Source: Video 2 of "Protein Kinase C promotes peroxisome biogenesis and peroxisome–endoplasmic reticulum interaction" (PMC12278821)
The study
The authors look for kinase signalling that affects peroxisome abundance in cultured human cells, and test whether protein kinase C (PKC) activity affects peroxisomes and their association with the endoplasmic reticulum (ER).

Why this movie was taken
It is one of three control movies (Videos 1-3, with identical captions), to be compared with three movies of cells treated with the PKC inhibitor Go6983. Live human U2OS cells, control condition, overexpress ER-mCherry (red, marks the ER) and GFP-SKL (green, GFP with a peroxisome-targeting signal, marks peroxisomes). Yellow is where the two colours overlap in the image. Single-panel, two-colour confocal time-lapse of a small cropped region; one frame collected every 2 s, shown at 3 frames per second. The file has about 34 distinct frames, the others being repeats. No clock is printed; total duration is not stated. Scale bar 1 µm.

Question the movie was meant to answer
In control cells, where are peroxisomes relative to the ER over time, and how much do they move?

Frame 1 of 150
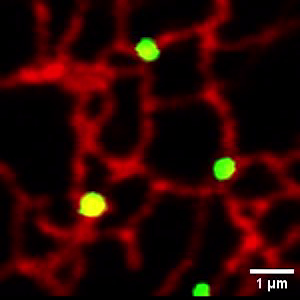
This is peripheral ER in a living U2OS cell, where membrane tubules fuse at three-way junctions into a polygonal net, and peroxisomes sit among them. ER-mCherry outlines the tubules and a few broader patches that may be small sheets or crowded junctions. PEX5 recognises the SKL signal and carries GFP into the peroxisome matrix, so the compact GFP-SKL bodies fit import-competent peroxisomes; the dark cytosol agrees, although faint unimported GFP could lie below the display range.

In other work, VAPB in the ER membrane binds ACBD5 on peroxisomes, with less than 15 nm between the two membranes, and silencing ACBD5 raised mean peroxisome speed from about 70 to 100 nm/s in fibroblasts (PMC5294785). The tether is also linked to lipid exchange. The study asks whether PKC activity influences this association; this untreated cell supplies the baseline.

At the start, four roundish peroxisomes are in view, the three complete ones about half a micrometre across. Two lie where tubules meet, with ER-mCherry overlapping them only partly. The third, at lower left, coincides with ER signal across nearly its whole profile, so it probably lies over or under a tubule. The fourth is cut off by the crop edge, with little ER beside it, so its association is unclear. Confocal overlap shows proximity but cannot resolve a tether. Whether these peroxisomes stay with their tubules needs later frames.

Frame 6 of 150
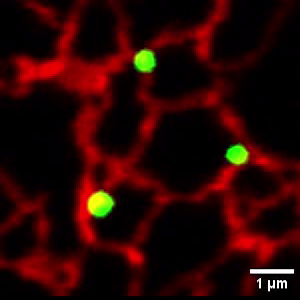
The ER network is remodelling, and the three fully visible peroxisomes shift without losing their neighbouring tubules. The right-hand peroxisome moves about 0.4 µm, yet tubules still converge on it, so it and its junction have travelled together. The upper one shifts about 0.3 µm and stays where tubules meet. This co-movement fits tethering, though crowding or shared cytoskeletal pulling could also produce it.

The lower-left peroxisome moves about 0.2 µm and now overlaps ER-mCherry mainly on the side facing a tubule. That supports the earlier idea that it lay over or under ER, and it remains adjacent. The peroxisome at the crop edge is gone, having left the field or focal plane, so its fate is unknown.

A faint tubule below the central polygon has disappeared, through retraction, sliding or loss of focus. Each distinct image is held for five frames, so this is a single 2-s step. These short displacements show no clear long-range, motor-driven run.

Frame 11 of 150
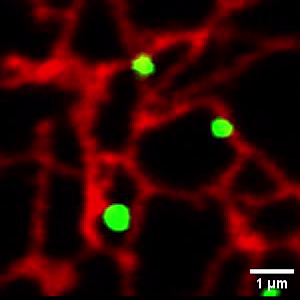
The right-hand peroxisome has changed its place on the ER while staying beside it. It moved about 0.7 µm and now lies against the side of a tubule, while the three-way junction it occupied remains behind. This weakens the earlier reading that peroxisome and junction travel as a unit. Contacts that slide or quickly re-form could explain this, as could the tubule itself sliding and carrying the peroxisome along.

The lower-left peroxisome shifts about 0.5 µm and loses its ER-mCherry overlap. It still abuts the thick tubule on one side, and the opposite tubule has moved closer, so lost overlap does not mean detachment. The upper peroxisome moves only about 0.1 µm, holding its junction even as the polygon below it narrows and neighbouring tubules realign.

A peroxisome appears at the lower crop edge; whether it is the one lost earlier is unclear. Individual tubules realign, but the ER around the two moving peroxisomes shifts overall by only about 0.1 µm, so carriage by the whole local network does not account for these moves. The right-hand one averages about 0.35 µm/s over this step, above the 0.24 µm/s used elsewhere as a cut-off for microtubule-dependent movement (PMC5888202), so a brief cytoskeletal pull is plausible.

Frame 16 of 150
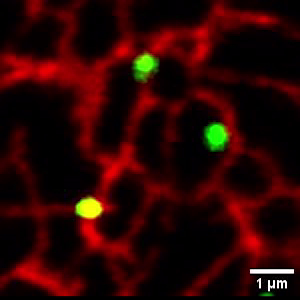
The lower-left peroxisome returns to the ER it had been abutting, which supports the view that lost overlap in the last frame was not lasting detachment. It moves about 0.7 µm and now coincides with ER-mCherry across almost its whole profile, where a thin side tubule meets the thicker one. That side tubule probably is the one that previously joined about 1 µm higher, so its junction may have slid down the thicker tubule. A persistent tether could have drawn the two together, but chance re-encounter in a crowded network, or overlap in depth, would look the same.

The upper peroxisome barely shifts as tubules around it rearrange; its new dimmer lobe could be elongation, a second peroxisome or motion during scanning. The right-hand one moves about 0.2 µm and stays beside its tubule. A faint tubule now partly divides the central polygon, through growth, sliding or entry into focus. Peroxisomes therefore keep ER neighbours while the network itself reorganises.

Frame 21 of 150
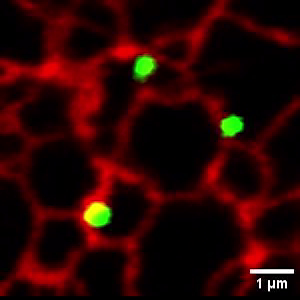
The right-hand peroxisome stays next to the ER but changes sides. It moves about 0.4 µm outward while the neighbouring tubule shifts toward the central polygon, so it now lies on the tubule's outer face. Their opposite movements weaken the earlier idea that the tubule simply carries it. A contact that slides around the tubule could explain this, as could release and rapid recapture, or the tubule passing above or below.

The lower-left peroxisome moves only about 0.25 µm and keeps its place at the side-tubule junction, though ER-mCherry now overlaps only the half facing the thick tubule. The upper one hardly moves; its dim lobe persists, though smaller, making a one-off scanning artefact less likely.

The ER itself changes more: the faint tubule dividing the central polygon is gone, while another now crosses a large polygon to the left. Tubule loss, junction sliding, new fusion or focus shifts could all contribute. The peroxisome at the lower edge has left view.

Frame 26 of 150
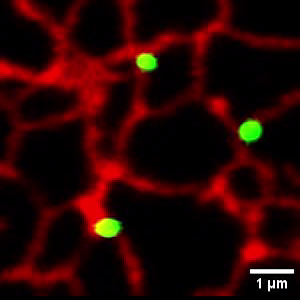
The right-hand peroxisome and its ER now move together again. The peroxisome shifts about 0.4 µm outward and the tubule bordering the central polygon bows the same way, so the gap between them does not open. A second tubule, which met the network lower down, now reaches the peroxisome's far side, probably because its junction slid up. With the opposite movements of the last interval, this suggests a contact that follows the ER without being fixed to one spot, though shared cytoskeletal pulling remains possible.

The lower-left peroxisome moves a similar distance along the thick tubule, leaving the side-tubule junction but staying at the thick tubule's end, where a thin tubule continues downward. It therefore seems associated with the thicker ER rather than that junction. The tubule that closed the small polygon beside it is no longer visible, merging two polygons through retraction, sliding or focus loss.

The upper peroxisome moves only 0.1 µm as the ER around it straightens. Its dim lobe has nearly gone, so stable elongation looks less likely.

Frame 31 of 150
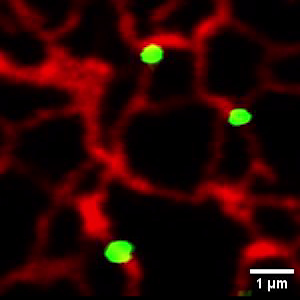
The lower-left peroxisome passes from one ER element to another without an obvious spell away from the membrane. It moves about 0.6 µm off the end of the thick ER and now overlaps ER-mCherry on the side facing the thin tubule that continues downward. This corrects my reading that it was tied to the thicker ER; sliding along continuous membrane, or release and recapture between frames, would fit better.

The right-hand peroxisome reverses, moving back about 0.4 µm to where a short, thicker tubule meets two thin ones enclosing a newly elongated polygon. The tubule bordering the central polygon swings inward as well, so both again shift the same way, by tethering or shared pulling.

The upper peroxisome moves about 0.2 µm toward its upper tubule and overlaps it, even as that tubule's link to the neighbouring ER patch disappears. Faint GFP-SKL at the lower crop edge probably marks another peroxisome. The movements remain short and change direction, unlike sustained motor-driven transport.

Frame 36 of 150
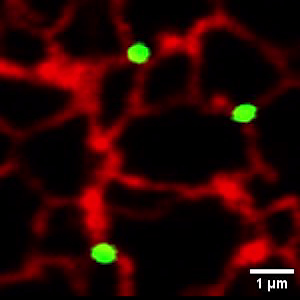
All three peroxisomes now sit where ER elements converge, and the network around them has changed more than their positions have. The right-hand peroxisome moves only about 0.1 µm, yet the tubule bordering the central polygon is gone, merging that polygon with the elongated one. The tubule may have retracted, zipped into its neighbour or left focus. The peroxisome keeps its other tubules, so its association does not depend on any single one.

The lower-left peroxisome shifts about 0.35 µm back to the thick ER, which now reaches down to meet it, while the thin tubule still lies against its other side. My earlier "passing" from one element to the other is better read as moving within a shared contact zone, by sliding or repeated recapture.

The upper peroxisome moves about 0.3 µm off its thick upper tubule to a junction whose link to the ER patch is visible again; that link may have regrown or only been out of focus. These shifts, probably within one 2-s step, remain short.

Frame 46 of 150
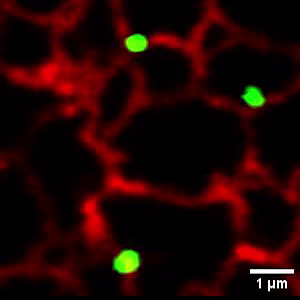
The right-hand peroxisome leaves its junction without leaving the ER. It first holds where three tubules converge, then shifts about 0.5 µm outward onto the tubule leading away from the central polygon, while the junction stays nearly in place. As when it left a junction earlier, this fits a contact that slides along continuous membrane or quickly re-forms; a short cytoskeletal pull could supply the force.

The lower-left peroxisome moves in the opposite sequence, about 0.4 µm and then 0.1 µm, away from the thick ER toward the thin tubule below it. ER-mCherry now overlaps its middle, and only faint ER still links it to the thick segment, so it continues to shuttle within one contact zone. The upper peroxisome drifts about 0.2 µm and keeps its neighbouring tubules.

The ER meanwhile closes a small polygon at the upper right, where a faint tubule first appeared inside the larger one, suggesting tubule growth and fusion, or entry into focus. The thick segment's side tubule disappears. Peroxisomes make unsynchronised, short moves, arguing against whole-field drift.

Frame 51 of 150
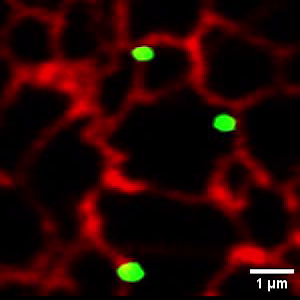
The right-hand peroxisome makes its largest move so far, about 0.9 µm, yet ends beside the ER again. It leaves the tubule leading outward, passes the three-way junction and settles in the central polygon against the inner face of the tubule running down from that junction. The junction itself shifts only about 0.3 µm, so network motion alone does not account for the jump. Over this one 2-s step the average speed is near 0.45 µm/s, above the 0.24 µm/s taken elsewhere as the cut-off for microtubule-dependent peroxisome movement (PMC5888202); a brief pull, with release and recapture or a sliding contact, is plausible.

The lower-left peroxisome moves about 0.25 µm as ER-mCherry extends from the thick segment to overlap its upper side, renewing that link. The upper one shifts similarly, staying where the arching tubule meets a descending one.

The tubule that closed the upper-right polygon is gone, so my suggested fusion was short-lived or only a focus change. A small ER loop opens below the right-hand peroxisome.

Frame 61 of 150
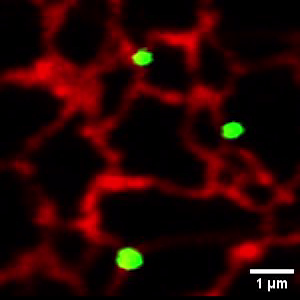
The right-hand peroxisome does not sustain its jump, so "settles" in my last note was too strong. It first moves back about 0.3 µm toward the three-way junction and then 0.4 µm down again, staying beside ER both times. A brief pull followed by local wandering fits better than a directed run.

The ER rebuilds around it. A tubule first reaches into the central polygon from the upper side. By the end, a broader junction sits above the peroxisome, and two tubules from it enclose a small new polygon with the peroxisome on its outer side. Tubule growth and fusion could produce this, as could sliding or zipping of existing tubules.

The upper peroxisome moves less than 0.2 µm per step and keeps ER on its outer side and below, although its link to the arching tubule fades. The lower-left one climbs about 0.3 µm toward the thick ER, whose earlier gap closes, while a faint tubule now approaches its other side. Peroxisomes thus exchange ER partners without obvious separation.

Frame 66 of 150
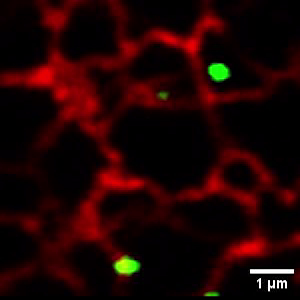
The right-hand peroxisome probably makes the largest move so far, about 1.4 µm toward the upper junctions, assuming it is the same organelle. In one 2-s step this would average near 0.7 µm/s, faster than the earlier jump and compatible with a brief microtubule-motor pull. It now lies inside a small polygon, close to one tubule but without clear ER-mCherry overlap, so the contact may have released or simply be unresolved.

The upper peroxisome, until now the steadiest, is missing from its junction. A small, dim GFP-SKL spot about 1 µm away, beside a patch of ER, could be that peroxisome leaving focus or a different one; its apparent stability may not have lasted.

The lower-left peroxisome shifts only about 0.2 µm and gains ER overlap at the thick segment's extension. Meanwhile, the two tubules enclosing the small polygon give way to one straight tubule, by zipping together, retraction or focus change. Another peroxisome enters at the lower edge, touching ER.

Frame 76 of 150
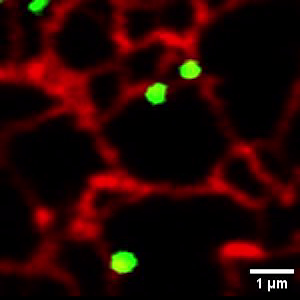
One peroxisome is clearly back on the ER, so the missing overlap in the last frame did not mean lasting separation. It moves about 0.35 µm onto the tubule descending from the upper junction, then a similar distance as that junction is rearranged, gaining ER-mCherry overlap. It now sits near the outer end of the arching ER, more than 1 µm from the inner end where the upper peroxisome used to stay, so position does not show which of the two earlier peroxisomes it is. The right-hand one was the nearer candidate for the 1.4 µm jump, but identity remains uncertain.

A second peroxisome appears just below it, only about 0.7 µm from where the right-hand one was last seen, so the right-hand one may instead have left focus and returned. In the next step this place is empty and a peroxisome lies about 1.3 µm away against a tubule, close to where the dim spot was. This could be a rapid motor-driven pull, or different peroxisomes entering and leaving focus.

The lower-left peroxisome moves only about 0.1 µm per step beside faint ER. A side tubule fades, merging two polygons, while a new branch divides the upper one, through growth, sliding or focus change. Peroxisomes thus remain near ER as local partners change.

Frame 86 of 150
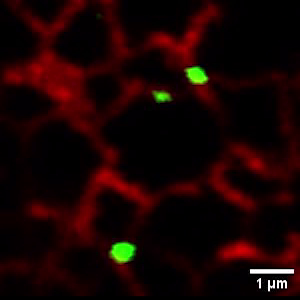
The two upper peroxisomes move together, while nearby ER forms new links around them. Each shifts outward, the junction peroxisome about 0.3 µm and its neighbour about 0.4 µm, then partly back. The ER junction above does not follow, so whole-field drift is unlikely; a shared tubule or cytoskeletal track could couple them. The neighbour's GFP-SKL dims sharply, then partly recovers while the other stays bright, probably by moving in depth. A small, dim peroxisome likewise appears in an open polygon at upper left and has all but vanished one step later. That makes focus changes a stronger explanation for the earlier jumps and disappearances than rapid motor-driven pulls.

A tubule beside the junction peroxisome first diverges from the descending one, then spans the large outer polygon, consistent with growth and fusion or sliding of an existing branch.

The lower-left peroxisome holds, then moves about 0.25 µm toward the thick ER as a small loop there widens and its faint edge reaches the peroxisome. ER-mCherry overlap falls, but tubules still adjoin it; the ER signal is also fainter overall, so this need not mean detachment.

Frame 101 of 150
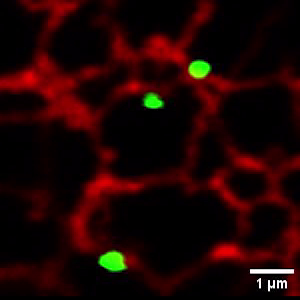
The three anchored-looking peroxisomes stay nearly put while a fourth wanders, so mobility differs among peroxisomes in this small region. The fourth, probably the dim body that had almost vanished in the upper-left polygon, brightens again in the open space without ER-mCherry overlap, about 0.6 µm from its last trace. It then moves 0.7 µm to touch ER at the crop edge and disappears. Its change of direction argues against one straight motor run, and because it brightened from almost nothing it is also moving in depth, so it may not be as far from ER as the projection suggests.

The junction peroxisome hardly shifts until a final 0.2 µm outward move. Its neighbour goes the opposite way, which weakens my idea that a shared tubule or track couples them; its GFP-SKL falls once more and then recovers, supporting movement in depth. The lower-left peroxisome moves less than 0.3 µm per step, from the top of the thin tubule to its side.

The loop beside the thick ER narrows progressively and nearly vanishes, consistent with ring closure by junction sliding. Another loop at right closes and persists, while a new tubule links the junction peroxisome's ER to the lower crossbar, by growth, splitting or focus change.

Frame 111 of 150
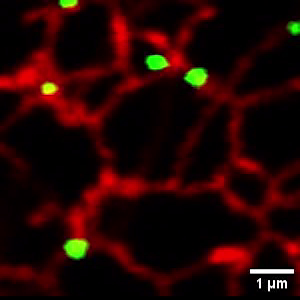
The neighbour peroxisome crosses to the other side of an ER tubule, so its stillness in the last note was only a pause. It holds for one step, then shifts about 0.8 µm into the small upper polygon and ends against the ER junction there. The tubule it crossed hardly moves, so this was not simple carriage by the ER; a short cytoskeletal pull over or under it is plausible.

The lower-left peroxisome moves about 0.6 µm, then 0.35 µm the same way, from the thin tubule to the tip of the thick ER, again shuttling within its contact zone.

The junction peroxisome moves only about 0.2 µm while the branch point beside it slides outward, leaving a single tubule between them. Zipping of the two tubules would explain this, and suggests it is held to membrane rather than to the branch point.

Three more peroxisomes enter view beside or over ER; one, fully overlapping an ER patch, probably came from another depth.

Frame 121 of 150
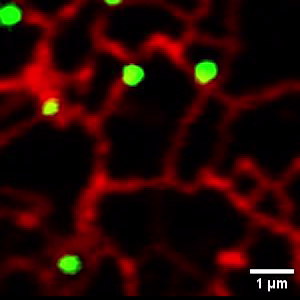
The neighbour peroxisome stays with the ER while the small polygon that held it comes apart. It moves about 0.3 µm toward the polygon's opposite wall as the tubule beneath it gives way, opening that space into the central polygon. It then shifts about 0.4 µm downward and ends where the strands from both sides meet a descending tubule. It could be bound to the membrane that formed this new junction, or have slid onto it; proximity alone cannot decide.

The peroxisome over the ER patch moves about 0.9 µm along a thick strand, then 0.7 µm mostly back, overlapping ER-mCherry throughout. Such back-and-forth movement shows that ER association does not mean immobility, though identity between frames is assumed.

The junction peroxisome moves only 0.1–0.2 µm; its ER overlap rises and then falls again, ending on the side where tubules reconverge beneath it. A faint ER strand arcs across part of the central polygon and then remains only as a dim stub from one wall, through partial retraction or a focus change. The lower-left peroxisome shifts 0.3 µm off the thick ER's tip onto fainter ER as the large polygon's lower border is rebuilt, by tubule rearrangement or a focus change.

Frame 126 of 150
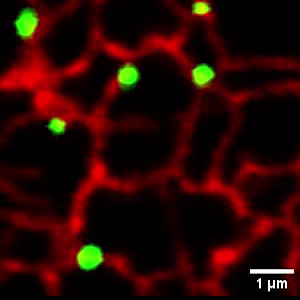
Most peroxisomes change place on the ER in this 2-s step, while the two at the central polygon's upper border hold. The lower-left peroxisome moves about 0.5 µm into the gap between the thick ER's tip and the next tubule, in the border of the large polygon. It could be bound to both membranes, though proximity cannot show that.

The peroxisome on the thick strand slips about 0.45 µm to its edge and loses about half its ER-mCherry signal, so that overlap was partly a matter of position over or under the strand.

The neighbour and junction peroxisomes move only about 0.1 µm. The ER strands now join just above the neighbour, leaving it beside the descending tubule, so it seems held to membrane near the junction without being part of the branch point.

The dim stub in the central polygon brightens but reaches no farther across, so it may be a tubule with a free tip that has come into better focus; growth is not shown. A faint tubule also spans the large lower polygon, and the small loops at right open. A peroxisome at the upper edge overlaps ER, but matching it to the one lost there would require about 2 µm of travel, so it may be a different one.

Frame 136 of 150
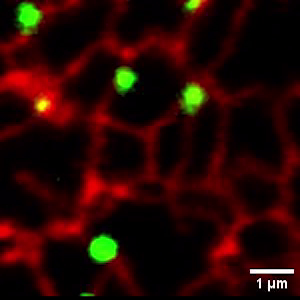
The ER divides the central polygon, as the former stub becomes part of a continuous strand. Within one step it joins slender tubules slanting down from the junction peroxisome; by the end one strand crosses the space and another drops from it to the lower crossbar. Tubule fusion and zipping of the slanting tubules would explain this, although the polygon's old wall may have swung inward and contributed, and tubules entering focus could look similar. The ER is not simply adding links, because the faint tubule spanning the large lower polygon is lost by the end, through detachment, sliding or focus change.

The junction peroxisome holds, then moves about 0.45 µm toward the new strand and ends where it meets older tubules. It may be carried by, or slide along, that membrane. The neighbour barely moves, even as its descending tubule fades.

The lower-left peroxisome moves about 0.3 µm, then 0.15 µm, ending at the apex of two thin tubules, apart from the thick ER. Any binding to both membranes was therefore brief. The ER-patch peroxisome slips back over the patch, regaining full overlap while GFP-SKL shrinks, probably through movement in depth.

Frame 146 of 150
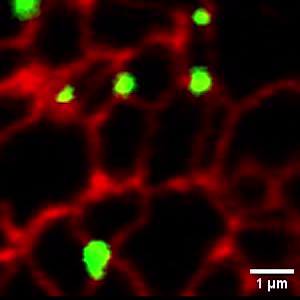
The lower-left peroxisome meets a smaller one where ER tubules converge. The newcomer, probably the body at the crop edge moving about 0.8 µm inward, comes to touch its lower side. The larger one moves about 0.35 µm away from its earlier position, then partly back, and a single tapered profile replaces the pair. That profile is at least as large as the two together, so neither has to have been lost. Mammalian peroxisomes are reported not to fuse as mitochondria do (PMC7041636), so this is probably close overlap, with elongation or focus loss of the newcomer as alternatives.

A tubule drops faintly from the crossbar, then reaches the same spot, again dividing the large lower polygon, which had lost its earlier dividing tubule in the last interval. The contact zone thus gains an ER partner, by growth and fusion or by the older tubule swinging across.

Meanwhile, the strand below the neighbour rises about 0.5 µm and meets it while the peroxisome barely moves, so ER also comes to peroxisomes. The junction peroxisome shifts back about 0.2 µm per step. The baseline remains ER-adjacent, mostly short-range wandering within a remodelling network.

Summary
The file holds 30 distinct images, one per 2 s, so it spans about 58 s. In this U2OS cell, import-competent peroxisomes sit within a peripheral ER network that remodels continually. In other work, VAPB–ACBD5 tethers hold the two membranes less than 15 nm apart (PMC5294785); here, only proximity is visible.

For the first 24 s, three peroxisomes mostly made short, reversing moves, shifting among tubules and junctions. One moved about 0.9 µm near 20 s, then wandered back. Around 26–30 s, jumps and disappearances made the identities of the upper two uncertain; movement in depth probably contributed. Near 36–38 s, a fourth peroxisome, also changing depth, moved within an open polygon without ER overlap and then to its edge, while the others nearly held still. By 44 s, one had crossed a tubule that hardly moved. At 52–54 s, new strands divided the central polygon, and by 58 s a tubule reached the lower-left peroxisome. If that is one organelle throughout, it ended only about 1.2 µm from its start after roughly 8 µm of back-and-forth travel.

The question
The movie answers partly. Every fully visible peroxisome had some ER-mCherry within about 0.2 µm of its edge, but so did roughly 80% of randomly placed sites in this dense net. ER filled more of the peroxisomes' immediate surroundings (about 55% against 40%), so the preference for ER is modest by this measure. ER-mCherry overlap itself came and went. The least associated were the peroxisome in the open polygon at frame 91 and, less certainly, the one at frame 66.

Movement was small: the median was about 0.2 µm per 2-s step and about nine in ten tracked steps were under 0.5 µm, often reversing, with occasional moves of 0.6–0.9 µm; the apparent 1.4 µm jump at frame 66 may be a change of identity. Particular tubules sometimes shift with a peroxisome (frame 26), but the overall shift of nearby ER did not predict peroxisome displacement, and it cannot explain frames 11, 51 or 111. Confocal overlap cannot prove tethering, and this control alone cannot show an effect of PKC.

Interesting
First, the lower-left peroxisome repeatedly exchanged ER partners within one zone (frames 26–46, 101–136). Its contacts may slide or quickly re-form. I am confident of the exchange but not the mechanism; faster volumetric imaging with a split-fluorescent contact reporter, with and without ACBD5, could test it.

Second, ER strands reached nearly stationary peroxisomes (frames 136–146). Peroxisomes might capture tubules or mark sites where junctions form, but chance in a dense network is a strong alternative, so confidence is low. Comparing new-junction positions with randomised peroxisome positions, then repeating after tether loss, would help. Microtubule labelling would show whether both follow shared tracks.

Third, a smaller body met the lower-left peroxisome, leaving one tapered profile at frame 146, at least as large as the pair. This is probably overlap, with transient contact or elongation possible; I am moderately sure it is not fusion, which mammalian peroxisomes are reported not to undergo (PMC7041636). Photoactivating matrix GFP in one partner and imaging a membrane marker in 3D would distinguish these.

